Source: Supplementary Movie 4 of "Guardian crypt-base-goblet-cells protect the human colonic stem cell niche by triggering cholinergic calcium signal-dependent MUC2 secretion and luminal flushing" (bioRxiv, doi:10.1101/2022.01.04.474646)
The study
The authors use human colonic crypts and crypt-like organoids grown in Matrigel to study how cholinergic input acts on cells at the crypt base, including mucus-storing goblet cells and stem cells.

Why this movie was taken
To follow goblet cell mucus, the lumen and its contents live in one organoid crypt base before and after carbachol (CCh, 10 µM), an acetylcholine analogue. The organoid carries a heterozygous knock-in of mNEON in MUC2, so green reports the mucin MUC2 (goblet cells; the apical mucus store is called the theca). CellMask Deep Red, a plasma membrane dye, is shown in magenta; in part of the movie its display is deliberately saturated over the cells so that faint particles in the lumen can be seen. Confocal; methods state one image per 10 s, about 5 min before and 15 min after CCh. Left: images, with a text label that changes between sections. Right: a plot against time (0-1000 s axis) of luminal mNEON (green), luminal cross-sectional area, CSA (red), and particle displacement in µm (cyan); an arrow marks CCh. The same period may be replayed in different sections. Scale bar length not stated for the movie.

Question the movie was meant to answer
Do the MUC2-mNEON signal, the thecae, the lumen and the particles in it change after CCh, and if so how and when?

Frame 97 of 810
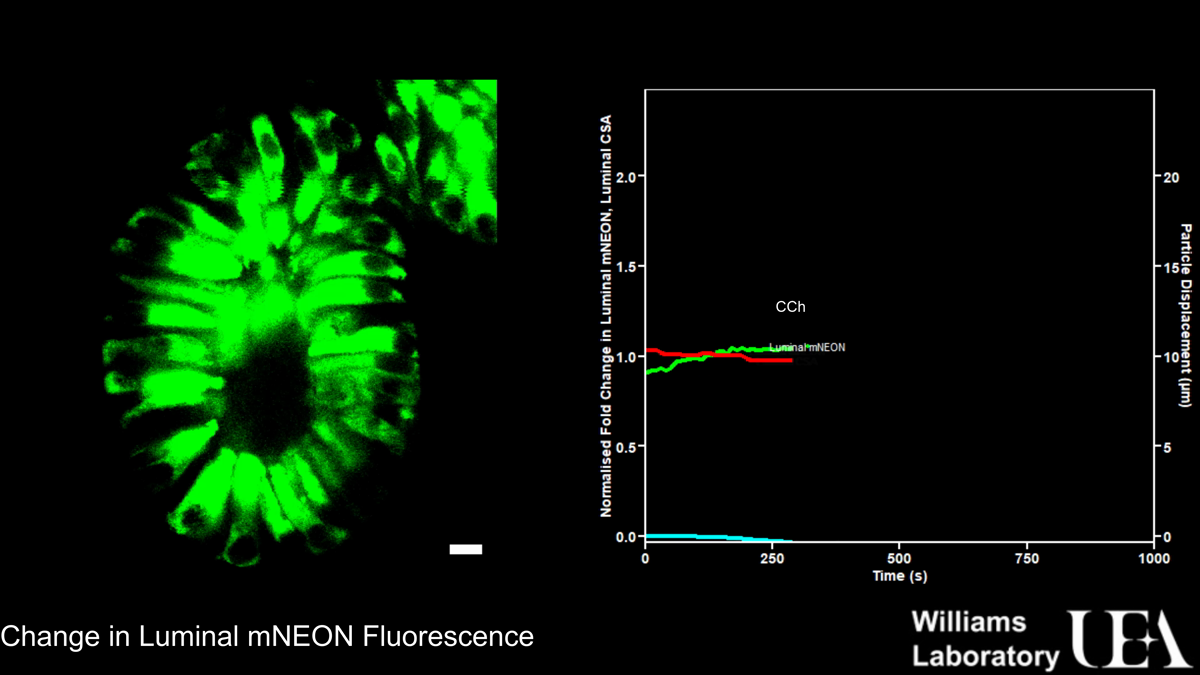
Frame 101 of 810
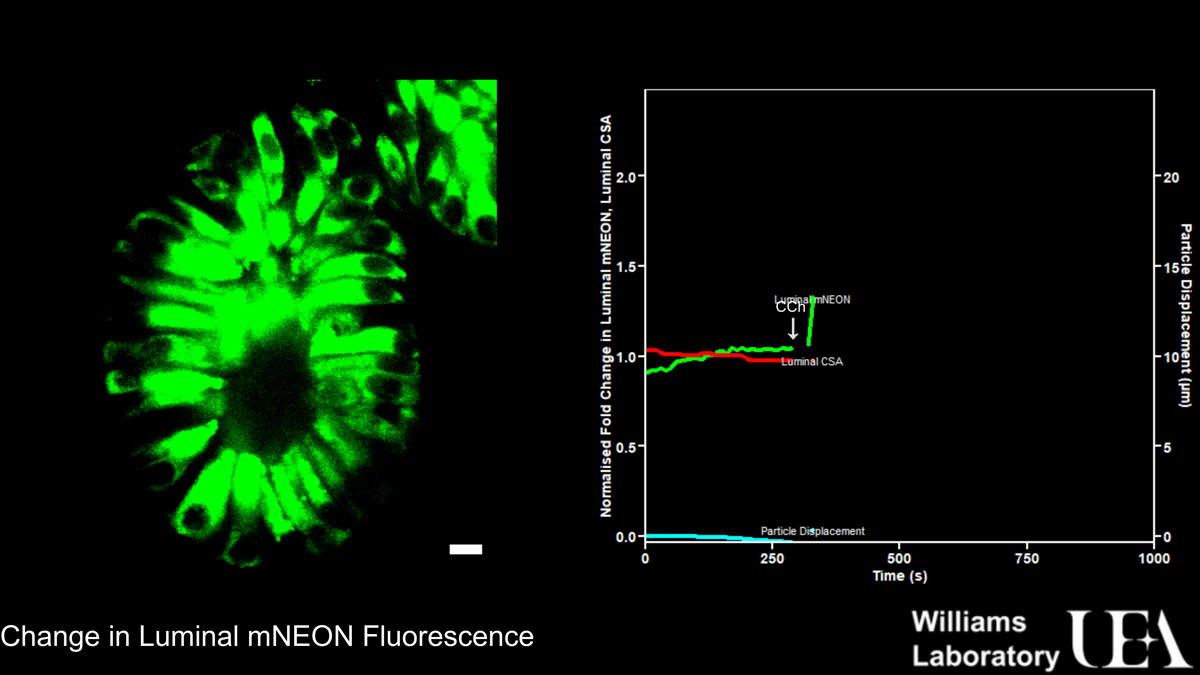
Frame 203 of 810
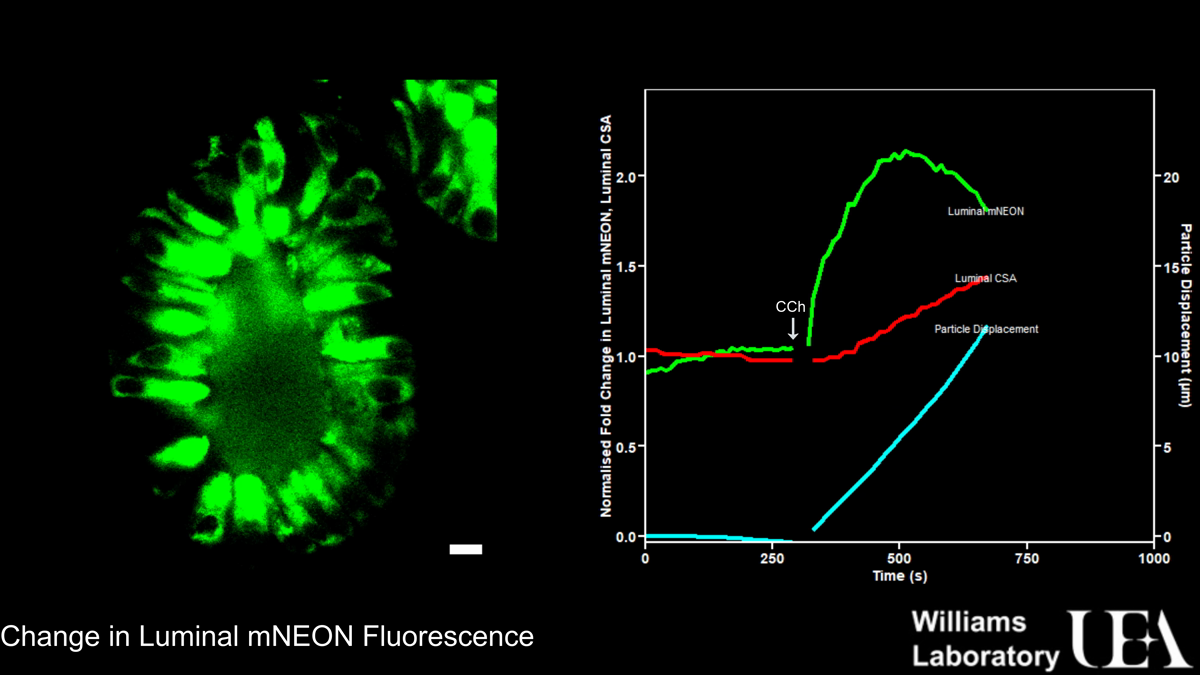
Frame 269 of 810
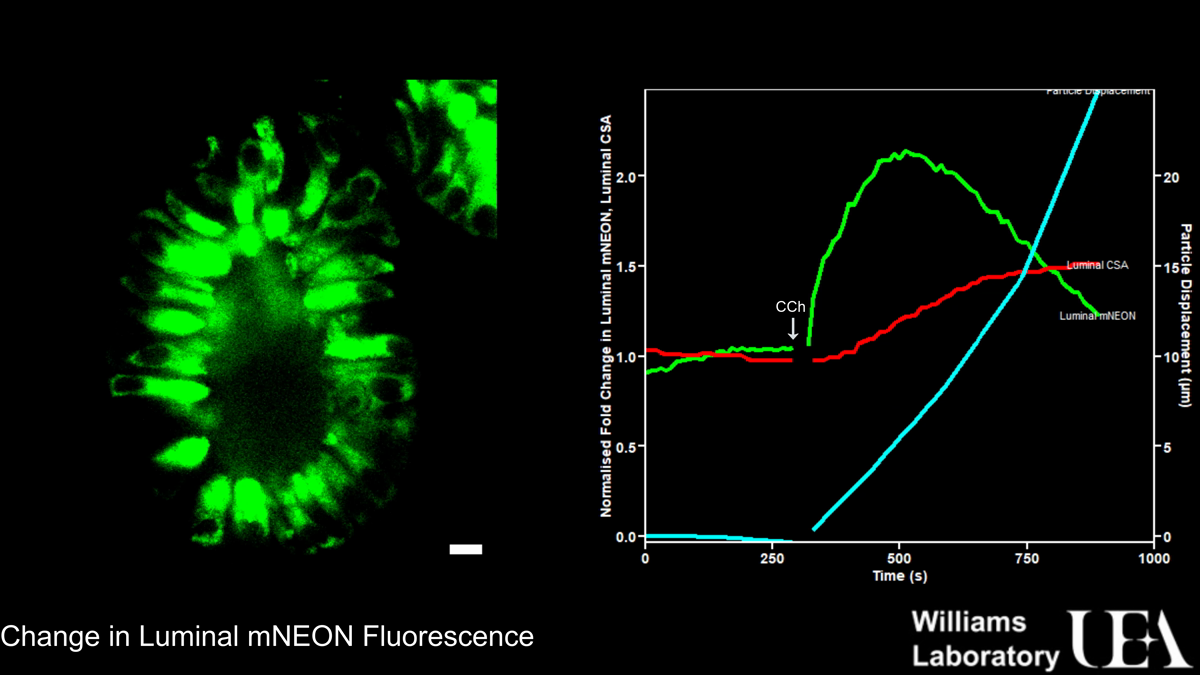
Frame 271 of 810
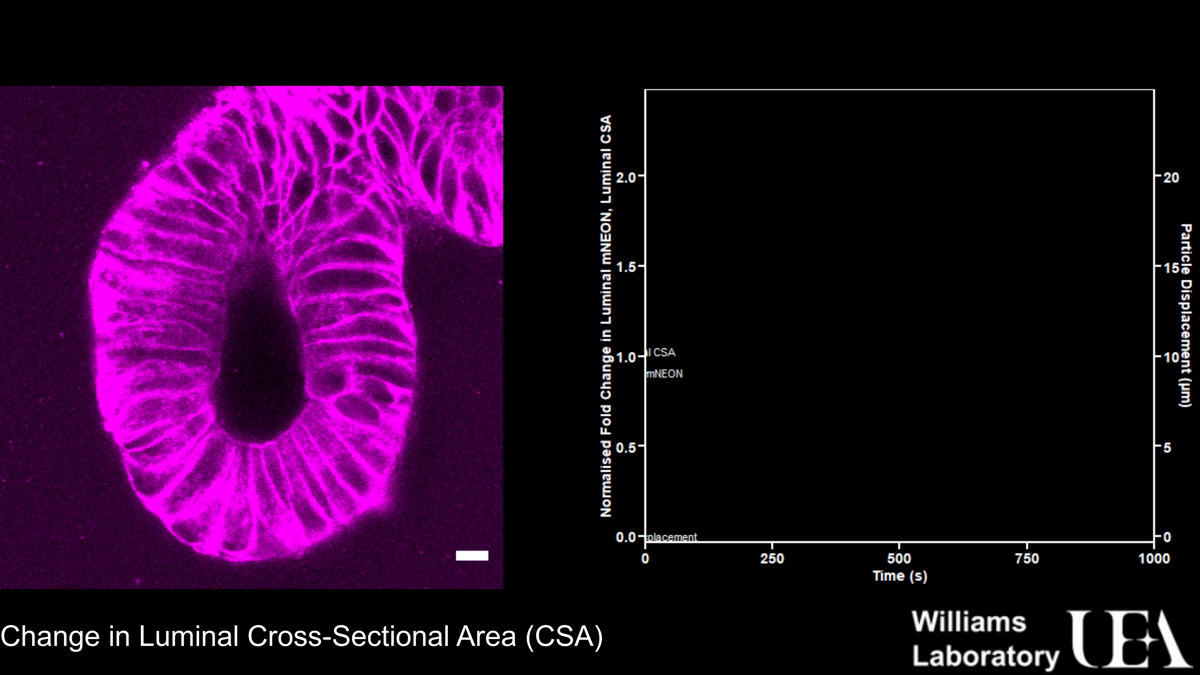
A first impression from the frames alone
The mucin load in the section may keep rising about 100 s past the intensity peak, then be lost as the lumen stops expanding. Seen: plotted luminal mNEON peaks near 2.1 at about 510 s while CSA is only about 1.2 and still rising. Inference: if the trace is mean intensity, mNEON times CSA approximates signal in the plane. From the plot it is about 2.5 at 510 s, 2.6-2.7 at 600-630 s, 2.4 at 745 s and 1.8 at 890 s. The first fall in mNEON would then be mostly dilution with little net loss. Real loss would begin only as CSA bends near 690 s and the particle trace speeds up. This shifts the apparent end of net mucin release and links clearance to outflow. Bleaching, background and out-of-focus theca light are not corrected, and plot readings are approximate.

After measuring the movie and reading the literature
Released mucin first dims largely by dilution
In one miniature human gut crypt, the mucin glow in the cavity first fades about as fast as the cavity's outline grows, as dilution would give, and the summed glow in the slice falls from about 100 seconds after the brightness peak, before the cavity stops growing, although background and bleaching are not controlled.

What this movie cannot test comes first. It shows one organoid in one optical plane at 8-bit display values, with no bleaching control for this lumen and no second luminal mNEON movie. Causes below are therefore inferred.

When carbachol reaches the organoid, goblet cells empty into a lumen that is also filling with fluid. Brightness behaves like a concentration, so dimming need not mean that mucin has left. The first reader proposed that mucin load rises for about 100 s after the brightness peak, and that loss starts near 690 s as the lumen stops growing and particles speed up.

The plot arithmetic is right: mNEON peaks at 510 s and its product with area at 610 s. It is also fragile, since subtracting baseline brings the product's peak to 540 s. I outlined the lumen in the membrane channel and summed the green in three regions at three thresholds. These nine measurements come from the same movie and are not independent. Between 520 and 600 s brightness falls in 9/9, area grows in 9/9 at about the same rate, and summed signal is flat in 8/9. This is what dilution would give. Against it, after baseline subtraction the sum is already falling in 5/9; scaling to volume instead makes it rise in 7/9. So dilution is the better reading of the first dimming, but a continued rise in load is not established.

The timing of loss does not support the reader. At 600-660 s, before or at the bend in area, the sum falls in 9/9 under all four corrections, and the fall steepens without a step. Against this, the raw plot product falls only 0.65 per 1000 s at 600-690 s, close to the dimming of neighbouring tissue, so bleaching could make up part of the early fall.

The link to outflow is unproven. The particle speed-up near 750 s is visible in one tracked particle. A second central particle, higher up, was already faster at the same time, but two off-centre ones were slower. Four or five particles cannot separate position from a true rise in flow. Washout estimated from two particles, 0.001-0.0025 per s, could cover the first loss but not the late 0.006-0.007 per s.

The paper plots intensity, area and theca shrinkage separately and describes transient fluid secretion that flushes the crypt. I found no product, dilution correction or timing of loss in what I read. The nearest other paper opened separates release from expansion in explants over many minutes. What remains new is a modest correction to how one trace should be read.

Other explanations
(1) Reader's strong form: net loss begins only near 690 s with the CSA bend and particle speed-up. Against: load falls at 600-660 s in 9/9 under four corrections. For: the raw plot product falls only 0.65 per 1000 s at 600-690 s, and an assumed bleach rate of 0.001/s leaves 0.90-0.97 of peak at 690 s. About 20%.
(2) Constant background multiplied by growing area. For: subtraction moves the plot maximum from 610 to 540 s, pixel maxima to 520-553 s, and makes load fall at 520-600 s in 5/9. Against: 4/9, including all three lower-lumen (unsaturated) measurements, stay flat. About 60% that it explains half or more of the claimed lag.
(3) Bleaching. For: neighbouring tissue dims about 0.6 per 1000 s after 600 s. Against: late luminal loss is ten times faster; control luminal trace is flat, though an unstimulated lumen is mostly background and so a weak control. About 10% as main cause overall, about 30% as a large part of the early loss.
(4) Focus drift. For: jump at CCh and pre-CCh shrinkage. Against: area is steady after about 720 s while loss continues. About 15%.
(5) Less out-of-focus light as thecae empty. Cannot be separated in one plane. About 35% as a major contributor.
(6) The particle speed-up marks faster outflow. Against: the higher of two central particles was already faster at the same time. For: about 1.3-fold rise over a matched stretch, and two higher off-centre particles are slow (nearness to the wall may explain that). Undecided on so few particles; about 40%.

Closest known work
Nearest opened: the source preprint 10.1101/2022.01.04.474646, which already has both traces and the hydrated-mucus flushing model. Left as new: only the product of the two traces and the order of dilution and signal loss, in one organoid.
PMC11271379 (opened, passages): separates CCh-induced mucus release (theca area) from mucus expansion (thickness) in mouse colon and ileum explants; same distinction, at 15-40 min, no luminal mucin signal.
PMC13038920 (opened, passages): review of coupled colonic fluid and mucus secretion; says how they are coupled is unclear; no luminal kinetics in the passages read.
PMC12866826 (opened, passages): CCh raises Muc2 in organoid supernatants; bicarbonate supports expansion; no live luminal integration in the passages read.
PMC8593611: abstract opening only. Halm and Halm 2000, the flow method, was not found and not read.

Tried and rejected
Fixed boxes: the core rises from about 5 to 73 and back to 16, far more than the plotted 2.1-fold, so the plotted trace carries offset or neck signal. Whole-lumen sums before CCh rejected for neck saturation. Maxima at 335 s in a check came from a black membrane frame and were dropped. Neighbouring tissue is a poor bleach control (25-46% saturated; may secrete). Baseline subtraction in the neck is unreliable because the pre-CCh neck is bright and saturated (its baseline-subtracted load goes negative late); those values are kept in the counts. My earlier statement that most of the particle speed-up is position was too strong: it rests on two central particles, and two off-centre particles higher up are slower. One automatic tracking search failed; mixed-particle fits in a check were not used. Broken versus smooth speed change in the lower particle is undecided.

